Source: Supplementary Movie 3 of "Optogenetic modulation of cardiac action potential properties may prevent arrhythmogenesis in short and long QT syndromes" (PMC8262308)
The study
The authors express light-sensitive channels in human iPSC-derived cardiomyocytes, or coculture the cardiomyocytes with channel-expressing cells, and test how timed light changes action potential duration (APD) and electrical activity in short and long QT syndrome models.

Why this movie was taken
It tests patterned light in a tissue model. A circular sheet (about 1 cm) of cardiomyocytes from a short QT syndrome patient lies on HEK293 cells expressing the channelrhodopsin CoChR. The voltage dye Di4-ANBDQBS reports electrical activity; colours are a fluorescence display, with no scale given. Blue light is projected by a micromirror device: a point stimulus at the left (S1), then a broad stimulus over the top half (S2). The legend describes part (a), without APD modulation, and part (b), with an added light pattern programmed to travel 40 ms behind the S1 wavefront. The file shows one unlabelled panel; whether it holds one or both parts, and in what order, is unsure. Frame interval and scale are not stated.

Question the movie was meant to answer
How does electrical activity spread across the sheet under this stimulation, and does the added light pattern change it?

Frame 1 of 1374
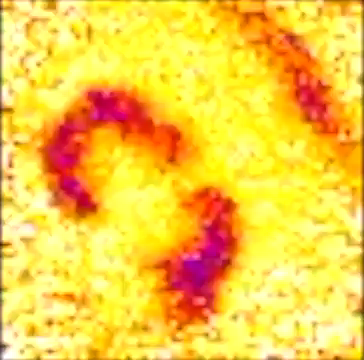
The system is a sheet of electrically coupled heart muscle cells in which each action potential excites its neighbours, normally sending one wave outward before the tissue recovers. Sodium and calcium currents depolarise these cells and potassium currents repolarise them. In short QT syndrome repolarisation comes too early, so refractoriness is brief and a wave occupies little tissue, leaving room for re-entry even in a 1 cm sheet. The HEK293 cells beneath supply optical control: blue light opens CoChR, and the inward cation current probably reaches the cardiomyocytes through gap junctions. S1 should launch a wave; S2 over the top half tests whether part of the sheet has recovered while the rest still blocks, a recipe for rotation. Light trailing the S1 front should prolong the plateau and refractoriness, removing that opportunity.

The sheet does not look quiet, nor does it carry a single front from a left-sided S1. Three separate narrow bands, most likely excited tissue, share it: a hooked arc at left, a thick curved segment below centre and a strip toward the upper right. The hook and the central segment have free ends within the sheet, around which waves can curl. This suggests re-entry already under way, but one frame cannot show direction or rotation.

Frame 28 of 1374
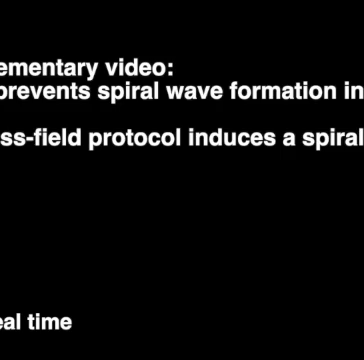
No tissue is visible now: a title card has replaced the voltage map, so nothing can be said about how the three excited bands moved, merged or died. Frame 1 probably does not show the sheet's starting state, as I had implied. It is more likely a preview taken from elsewhere in the recording, so its broken bands cannot be placed before or after S1 and S2.

The cropped text says that a cross-field protocol induces a spiral and that some intervention prevents spiral wave formation. Those are the authors' statements, still to be tested against the recording. They suggest that a control sequence comes next. If so, the thing to watch is whether the S2 response spreads into recovered cells but stops at cells still refractory behind the S1 wave, leaving a free end that can curl. The card mentions "real time", but the playback factor is cut off, so conduction speed and rotation period remain unknown.

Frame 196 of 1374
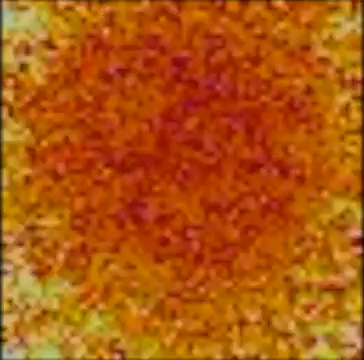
The sheet is most likely at rest between beats, its cells sharing nearly the same membrane voltage and none driving a wave into its neighbours. The voltage signal is fairly even across the middle, broken only by fine speckle, with no front, free wave end or refractory tail like the bands in the opening image. The different, patchier signal in the corners follows the outline of a round sheet in a square field, so it probably marks sparse or absent tissue rather than excited cells. With no scale, one frame cannot exclude the whole sheet being depolarised together, though short action potentials make that less likely.

If this is rest, the whole sheet should be recovered and excitable, and S2 alone would find no refractory tissue to block against. S1 must first create that uneven recovery. No response to S1 is visible yet, and nothing here shows whether this is the control or the light-modulated run.

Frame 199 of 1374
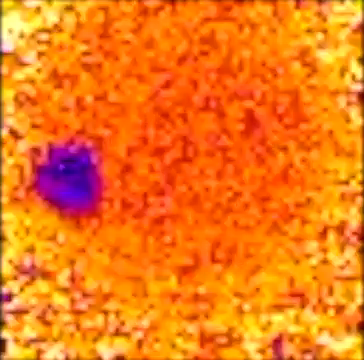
The cells at the left of the sheet have probably been driven to threshold by S1. A compact patch there, about a sixth of the sheet's width, has shifted sharply in voltage signal within three frames, where it was indistinguishable from its surroundings before. Blue light would open CoChR in the underlying HEK293 cells, and their inward current, passed through gap junctions, would open cardiomyocyte sodium channels. The patch must hold enough excited cells to supply the unexcited cells around its rim, or the response would die locally. Stimulus light leaking into the voltage recording could contribute to such a spot, so outward spread is the test of a true action potential.

The rest of the sheet still lacks a front, which supports the earlier reading that it was resting and therefore excitable. Its overall brightening fits a fade-in of the video rather than depolarisation. No S2 response or trailing light effect is visible, so control and modulated runs remain indistinguishable.

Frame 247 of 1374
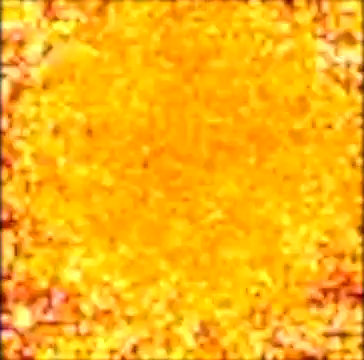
The S1 patch has now set off a true propagated action potential, which crossed the whole sheet once and died at the far edge. Excited cells spread from the patch as an arc, then as a band running nearly edge to edge. The front gained about a fifth of the field every eight frames, as expected if each row of cells depolarises the next through gap junctions. This steady advance makes stimulus light leak an inadequate explanation.

The wave met only resting tissue, so it had nowhere to break. The cells behind it had just fired and were probably refractory, so it could not turn back. Its narrow width fits early repolarisation, although a display that emphasises the upstroke would also shorten the band.

The sheet is now even again, without re-entry or a visible S2 response. An even signal does not prove full recovery: the last cells activated, at the right, may recover latest. Whether trailing light was applied remains undetermined.

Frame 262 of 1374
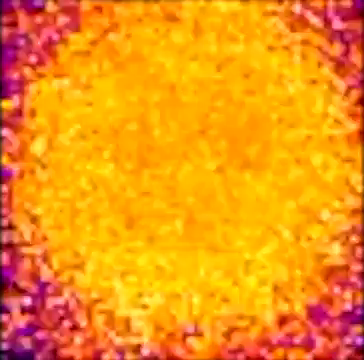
The sheet stays electrically quiet after the S1 wave: no patch of cells depolarises and no front crosses the tissue. The large signal swings occur mainly around and outside the round margin, where they brighten and darken together within a few frames and reverse without spreading inward. Coupled cardiomyocytes would pass excitation from neighbour to neighbour, so this is more likely background fluctuation where there is little dyed tissue.

The silence means that no late excitation has returned from the far edge and no spontaneous beat has arisen, although iPSC-derived cardiomyocytes can beat on their own. The upper half has not changed separately from the lower half, so S2 has not visibly captured it.

Underneath, potassium currents have probably repolarised the cells and sodium channels are recovering, earliest near the S1 site and latest at the right. As that difference fades, S2 would become less able to meet partial block, but the unknown frame interval prevents judging how much of this window remains.

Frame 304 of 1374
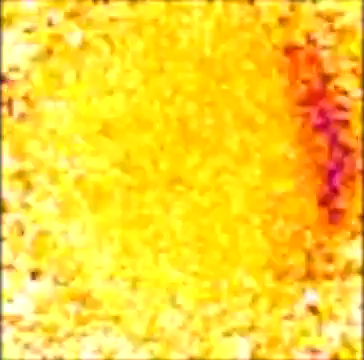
The sheet has fired a second propagated beat from the same left-sided site, and the last cells to be excited, at the right margin, are now finishing it. Return to that site favours another S1 pulse over a spontaneous beat. The patch was excited by frame 271, opened into an arc as the cells at its origin returned toward baseline, then swept rightward as a band. Its ends ran out toward the sheet's margins instead of curling inward.

The 72 frames between beats let the cells recover, since the new wave met no block and crossed in about 30 frames, much like the first. Sodium channel availability and coupling therefore seem adequate at this rate. The S2 window I was timing after the first wave was probably premature: that wave looks like one beat of an S1 train.

No separate band or persistent signal follows the front, so trailing light has no obvious effect here, though this display could hide a prolonged plateau. The upper half has not responded separately to S2.

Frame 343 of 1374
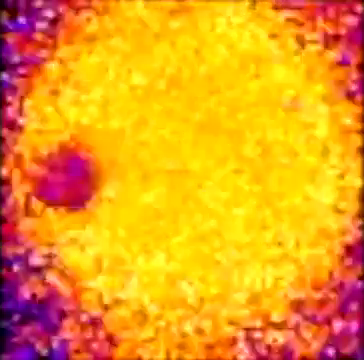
The cells at the left have been driven for a third time, after the second wave died at the right margin and the sheet stayed quiet for roughly 30 frames. The patch of changed voltage signal reappears at the same site, still compact and not yet an arc, so capture of its neighbours has yet to be shown. The spacing, about 70 frames for both intervals, supports an S1 train at a fixed rate and makes spontaneous beating less likely.

Underneath, potassium currents have probably returned the cells to rest and sodium channels have recovered. The right-hand cells fired only about 40 frames ago, but the new wave should take about 30 more to reach them, so every cell gets a similar rest. Regular pacing therefore does not expose the left-to-right difference in recovery; S2, exciting early- and late-recovering cells together, could.

The upper half has not responded separately, and no trailing-light effect is visible.

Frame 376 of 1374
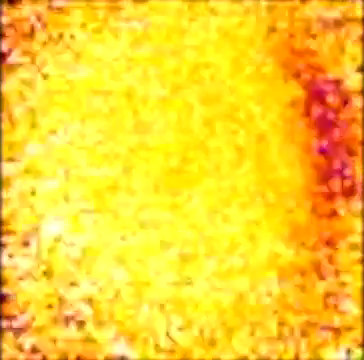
The third S1 stimulus has captured its neighbours, confirming what the compact patch left open, and the right-margin cells are now firing last. Excitation filled much of the left side, then left its origin as an arc whose cells there returned toward baseline by frame 354. The front advanced at about the same pace as before, so the cells show no sign of failing conduction at this rate. The arc's ends stayed close to the sheet's edge and slid along it, leaving no end around which the wave could curl.

The band's leading edge is sharp and its rear more gradual, as expected if sodium current depolarises cells abruptly while potassium currents repolarise them more slowly. Recovery is therefore probably most advanced at left and least at right, the gradient an S2 could exploit. The upper and lower halves remain matched, so S2 has not visibly acted. No second band follows the front, although a display favouring the upstroke could still hide plateau prolongation.

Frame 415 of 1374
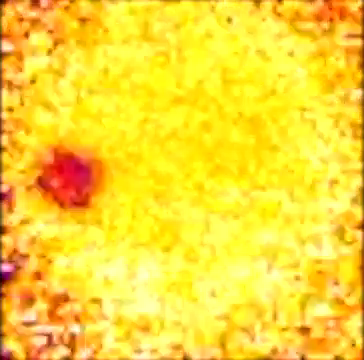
The sheet has finished its third beat, rested, and been driven a fourth time from the left. The last excited cells, at the right margin, were almost back to baseline by frame 383. The wave ended there because it had only the sheet's edge ahead and, probably, refractory cells behind. No return wave or spontaneous beat broke the quiet of about 30 frames before the patch reappeared between frames 409 and 415. It is still compact, so capture of its neighbours is not yet shown.

The spacing is again about 70 frames, as expected of a fixed-rate S1 train. The patch has a similar size and place each time, so CoChR in the HEK293 cells probably still passes enough current, without obvious rundown. Such a train typically brings action potential duration and refractoriness to a steady value, so a later S2 would meet a reproducible recovery gradient. The upper half has not fired separately, and nothing yet distinguishes the control from the modulated run.

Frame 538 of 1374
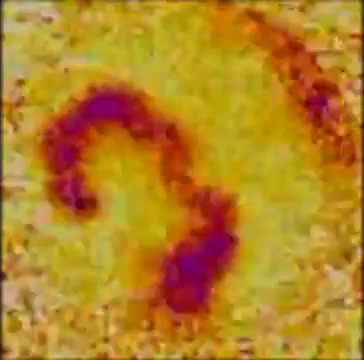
The sheet has gone from paced beats to sustained re-entry. With the fourth S1 wave a little past mid-sheet, cells across most of the upper half fired almost together between frames 430 and 433, far too early for the train, so this is most likely S2. On the right it excited resting cells ahead of the S1 front, and that response merged with the S1 wave and left by the right margin. On the left it re-excited cells behind the S1 wave that had already repolarised. That second patch probably blocked toward cells the S1 wave had just left, so it moved down into recovered lower-left tissue, then turned right and up, with a free end curling by 448–451.

The wave turns counterclockwise about every 25 frames, against 72 for pacing, and completes roughly four turns. Each site stays excited for only about 9 of those frames, so early repolarisation leaves recovered tissue for the arm to re-enter. The arm is thin at a kink and separates there at 511–514 before rejoining by 520, suggesting locally weak conduction.

The spiral persists as the picture fades, and its bands match frame 1, which was therefore a preview of this stage. This is probably the unmodulated control.

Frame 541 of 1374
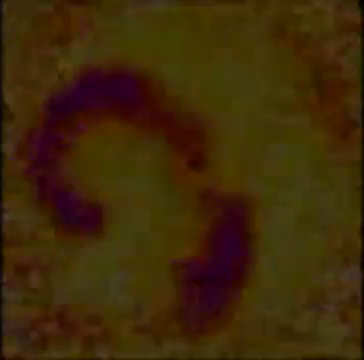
Re-entry is still running as the recording fades out: the cells ahead of the spiral have recovered enough to be excited again, so the wave keeps feeding itself without S1. The hook at left has pushed outward while its free tip advances down and toward the centre, supporting the counterclockwise turn inferred earlier. The outer strip at upper right has nearly reached the margin and is dying there, while the inner arms persist.

The fronts gain roughly a twentieth of the field in three frames, somewhat slower than the paced waves. That would fit sodium channels only partly recovered at this short cycle, with curvature adding load.

At the earlier kink, the arm again appears separated into an upper arc and a lower segment. It parted at the same place one turn earlier, at full brightness, so the fade alone does not explain the gap. Recurrence at one site favours locally poor coupling or slow recovery, perhaps with conduction too weak to display rather than fully blocked. Last time the pieces rejoined, so the gap need not seed a second spiral. No termination of the spiral is visible.

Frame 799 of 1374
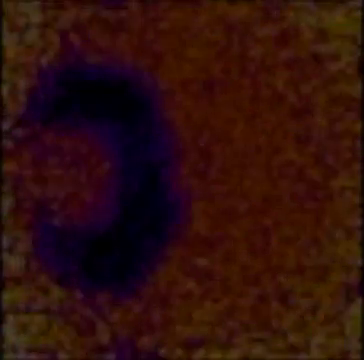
The sheet is carrying an orderly paced wave again, but this is a new run: the spiral was cut off by a change of sequence, so its disappearance is not evidence that light stopped it. The card between them names APD prolongation as preventing the cross-field arrhythmia, which makes this probably the modulated run and strengthens the reading of the first as control.

Cells excited at the left have spread an action potential into an arc, and the tissue ahead looks uniformly unexcited, so the front has nothing to block against. The arc's two ends bend back to the left margin, leaving no evident free tip.

Cells at the origin have returned most of the way toward baseline, with a slight residual difference from the tissue ahead. That residue could be a light-prolonged plateau or just unfinished repolarisation. Trailing light should hold cells depolarised, and so refractory, behind the front, but no such plateau is clear. The decisive test is S2.

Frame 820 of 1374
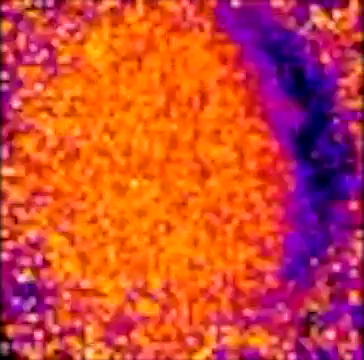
The S1 wave has crossed the sheet as one unbroken front, and cells at the right margin are now firing last. It gained about half the field in 21 frames, close to the paced waves of the first run, so sodium current and gap-junction coupling appear to support conduction equally well here. The arc's ends slid along the upper and lower edges without curling inward.

Repolarisation followed at nearly the same speed. The band kept a roughly constant width until it reached the edge, implying similar displayed action potential duration across the sheet, about 10 frames at each site. The slight residue I noted at the origin faded by about frame 809, so it was more likely unfinished repolarisation than a held plateau.

No prolonged depolarisation trails the front. The light pattern may be reserved for a later beat, perhaps the one before S2, or this display may hide it. S2 has not visibly acted, so protection remains untested.

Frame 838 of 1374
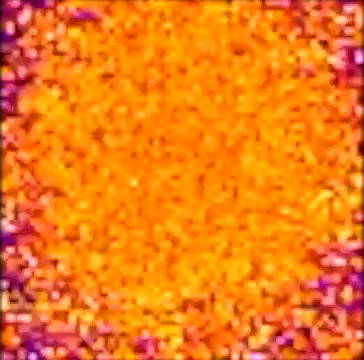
The S1 wave has ended at the right margin and the sheet is resting again. The last excited cells shrank to a thin strip by frame 823, left only a faint remnant at 826 and had essentially returned to baseline by 829. The wave died there because the tissue ended ahead of it and the cells behind had only just fired, so they were probably still refractory.

Those right-hand cells recovered in about 6–9 frames, much as they did after the third beat of the control run. A light-held plateau should have lingered here, so this beat was probably not prolonged, unless the display removes slow signals. Potassium currents have presumably brought the cells back to rest, with sodium channels on the right recovering last.

No second front or separate upper-half response follows. The margin's brightening and reversal by frame 838 do not spread inward, so they are probably background fluctuation rather than S2. Protection remains untested.

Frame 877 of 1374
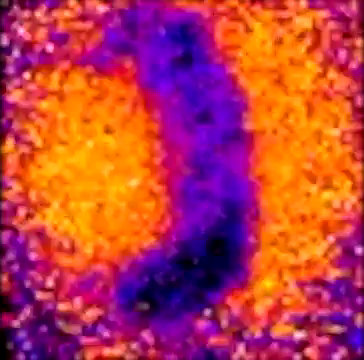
The sheet has been paced again in the second run, and a new S1 wave is crossing tissue that was quiet until at least frame 857. Cells at the left were excited by 864, and their wave opened into an arc by 871, about 72 frames after the matching stage of the previous beat. The control's S1 rate therefore seems to be kept, which makes the two runs comparable before S2.

The front advances about a seventh of the field in six frames, as before, so excitability and coupling appear unchanged. Cells at the origin were nearly back to baseline by 871 and fully so by 877, showing no held plateau. Trailing light has probably not acted on this beat either, unless the display suppresses slow signals.

The lower limb bends back toward the left, but its rear end lies near the margin, where cells are finishing repolarisation; it is not evidently a free tip. Its stronger signal may reflect denser dyed tissue. S2 has not visibly acted.

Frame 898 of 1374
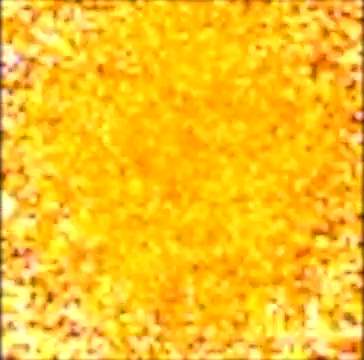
The second beat of this run has ended at the right margin and the sheet is resting. Its band narrowed against that margin by frame 891, left a faint remnant at 895 and was gone by 898. The lower limb slid along the edge instead of curling, confirming that it was not a free tip. The wave died with no tissue ahead and probably refractory cells behind.

Repolarisation kept pace with the front, and the last cells recovered within about 8 frames, so potassium currents probably ended this action potential on the usual schedule, without a visible light-held plateau.

In the control, S2 captured the upper left about 20 frames after the S1 patch appeared. That delay has now passed here, yet those cells stayed quiet although they look repolarised. S2 was therefore probably not given on this beat, rather than blocked. The whole-field brightening also affected tissue-poor corners and occurred mid-wave at 881, so it is unlikely to be synchronous depolarisation. Protection remains untested.

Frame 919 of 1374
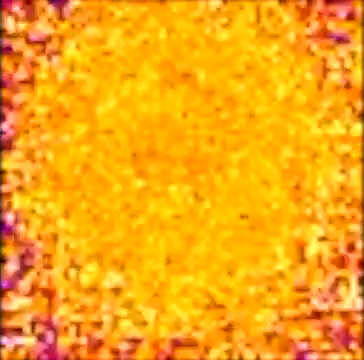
The sheet stays at rest between paced beats, with no cells firing on their own and no excitation returning from the right margin where the last wave died. Across the middle of the sheet the voltage signal holds steady through frame 919. Only the tissue-poor rim and corners swing, reversing every few frames without sending a front inward, so this is background fluctuation like that seen between earlier beats.

The quiet is informative about CoChR: light strong enough to open it over a wide area should depolarise the coupled cardiomyocytes, so neither S2 nor a lingering light pattern is evident in this gap.

Underneath, potassium conductance probably holds the cells near rest while sodium channels finish recovering, including those at the right, which fired about 30 frames ago. The left-to-right recovery difference should therefore be fading. At the established spacing of roughly 70 frames, the next S1 is due around frame 930. Protection against re-entry remains untested.

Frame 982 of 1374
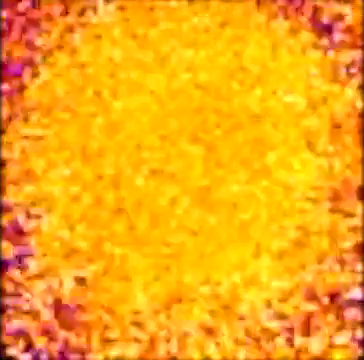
The sheet has completed a third paced beat of this run and returned to rest, so the S1 train continues as predicted. Cells at the left fired between frames 929 and 940, and by 940 they had opened into an arc around an origin already repolarising. The wave then swept right as one unbroken band, reached the margin by 961 and was gone by 971. Its pace and width resemble earlier beats, which suggests unchanged sodium current, coupling and displayed action potential duration.

The last cells recovered within about 10 frames, so no light-held plateau is evident, unless the display hides it. The upper-left cells stayed quiet through the delay at which S2 captured them in the control, making S2 on this beat unlikely.

In the control, S2 followed the fourth visible S1 wave. If this run matches it, the decisive beat should begin just after frame 1000, and trailing light may be reserved for it. Protection remains untested.

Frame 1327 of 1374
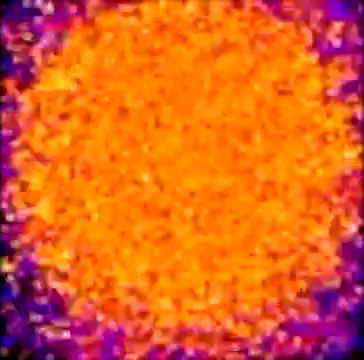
The sheet has come through the S2 test without re-entry, probably because the cells behind the fourth S1 front were held depolarised. That beat began at frame 1003, but by 1012 the cells at its origin had stopped partway back to baseline. In the lower left, outside the S2 zone, the signal stayed shifted for about 20 frames, against 12 on earlier beats. This fits trailing light opening CoChR, prolonging the action potential and keeping sodium channels inactivated, although stimulus light could add to the signal.

S2 did capture tissue: between 1018 and 1021 the resting upper right fired ahead of the front, at nearly the control's timing. The upper left did not fire anew. Without a patch behind the front, nothing entered the lower left; the merged wave left at the right, and the sheet was quiet by 1033.

It stayed quiet for about 100 frames. Two beats then began near the centre, at about 1135 and 1255, each spreading as a closed ring that died at the rim. The new site and slower rhythm suggest spontaneous firing, and show that the cells remained excitable. At 1327 the sheet is again at rest.

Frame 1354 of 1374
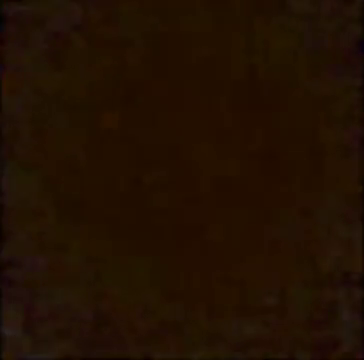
The sheet stays at rest until the recording fades out, with no cells firing and no wave circulating. From frame 1327 to about 1349 the tissue shows no arc, band or free wave end. That is roughly one turn of the control spiral, which always kept excited bands in view. The signal swings are strongest at the tissue-poor rim and reverse within a few frames, so they are background fluctuation rather than synchronous firing. The final darkening is a video fade, not repolarisation.

This rest is most likely the pause between slow beats rather than lasting silence. The two centre-born waves were about 120 frames apart, so another would be due only near frame 1375, after the fade. Potassium currents are probably holding the cells near rest, with sodium channels recovered.

The control ended in sustained rotation; this run ends in an excitable, resting sheet. With the lengthened S1 response and the absent upper-left S2 response already seen, that supports prolonged refractoriness having denied S2 a path to re-enter, although one run cannot show how reliably it does so.

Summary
Cardiomyocytes in this sheet excite their neighbours through gap junctions, while CoChR-expressing HEK293 cells probably supply the light-triggered current; opsin-expressing HEK cells can pace human iPSC-cardiomyocyte layers despite little connexin 43 (PMC8249938). In the first run, the cells at left fired at frames 199, 271, 343 and 415, a fixed 72-frame train. Each of the first three waves crossed as one unbroken band and died at the right margin. Between 430 and 433 most of the upper half fired early, most likely to S2. On the right this merged with the fourth S1 wave; on the left it re-excited recovered cells behind that wave. The left response entered the lower left, curled by 448–451, and rotated counterclockwise about every 25 frames until the fade at 538–541. Frame 1 is a preview of this stage.

A second run, probably with light modulation, kept the same train (about 799, then 859, 931 and 1003). On the fourth beat the cells behind the front repolarised late, S2 fired the upper right but not the upper left, and all activity ended by 1033. Two waves later arose near the centre, at about 1135 and 1255, and spread as closed rings. The sheet then rested until the fade.

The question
Yes, for this pair of runs. Paced waves cross once and end. In the control, S2 captures cells both ahead of and behind the S1 wave, and the response behind becomes the spiral (433–541). In the second run, S2 comes at nearly the same delay but only the tissue ahead fires (1021), so no wave turns back. The likely reason is visible: in the lower left, outside the S2 zone, the displayed response lasts about 20 frames on that beat against 12 on earlier beats. This supports prolonged refractoriness as the protection. The limits are that light delivery is not shown, stimulus light could contribute to the lingering signal, refractoriness was not measured directly, and there is one run per condition.

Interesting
First, the spiral arm separates at the same kink on successive turns (511–514 and 541) and rejoined by 520 on the earlier one. Poorly coupled cells, locally dense HEK293 cells or slow recovery could weaken conduction there. Confidence is moderate that the weak spot is fixed, low on its cause. Mapping conduction at several pacing rates, then staining connexin 43 and both cell types, would test this.

Second, spiral fronts move about a fifth to a quarter slower than paced ones, yet each site stays excited for a similar time, about 8–9 frames. The narrower arms therefore reflect slower conduction more than shorter action potentials, perhaps from partial sodium channel recovery. Confidence is moderate, since sampling is coarse. Raw voltage traces and restitution curves would test it.

Third, after stimulation stopped the sheet was quiet for about 100 frames, then fired twice from near the centre, 120 frames apart. This suggests an intrinsic pacemaker site that the faster S1 train had overdriven, although an unseen central stimulus is not excluded. Confidence is moderate. Longer unpaced recordings, with and without HEK293 cells, would show whether the site and rhythm are stable.

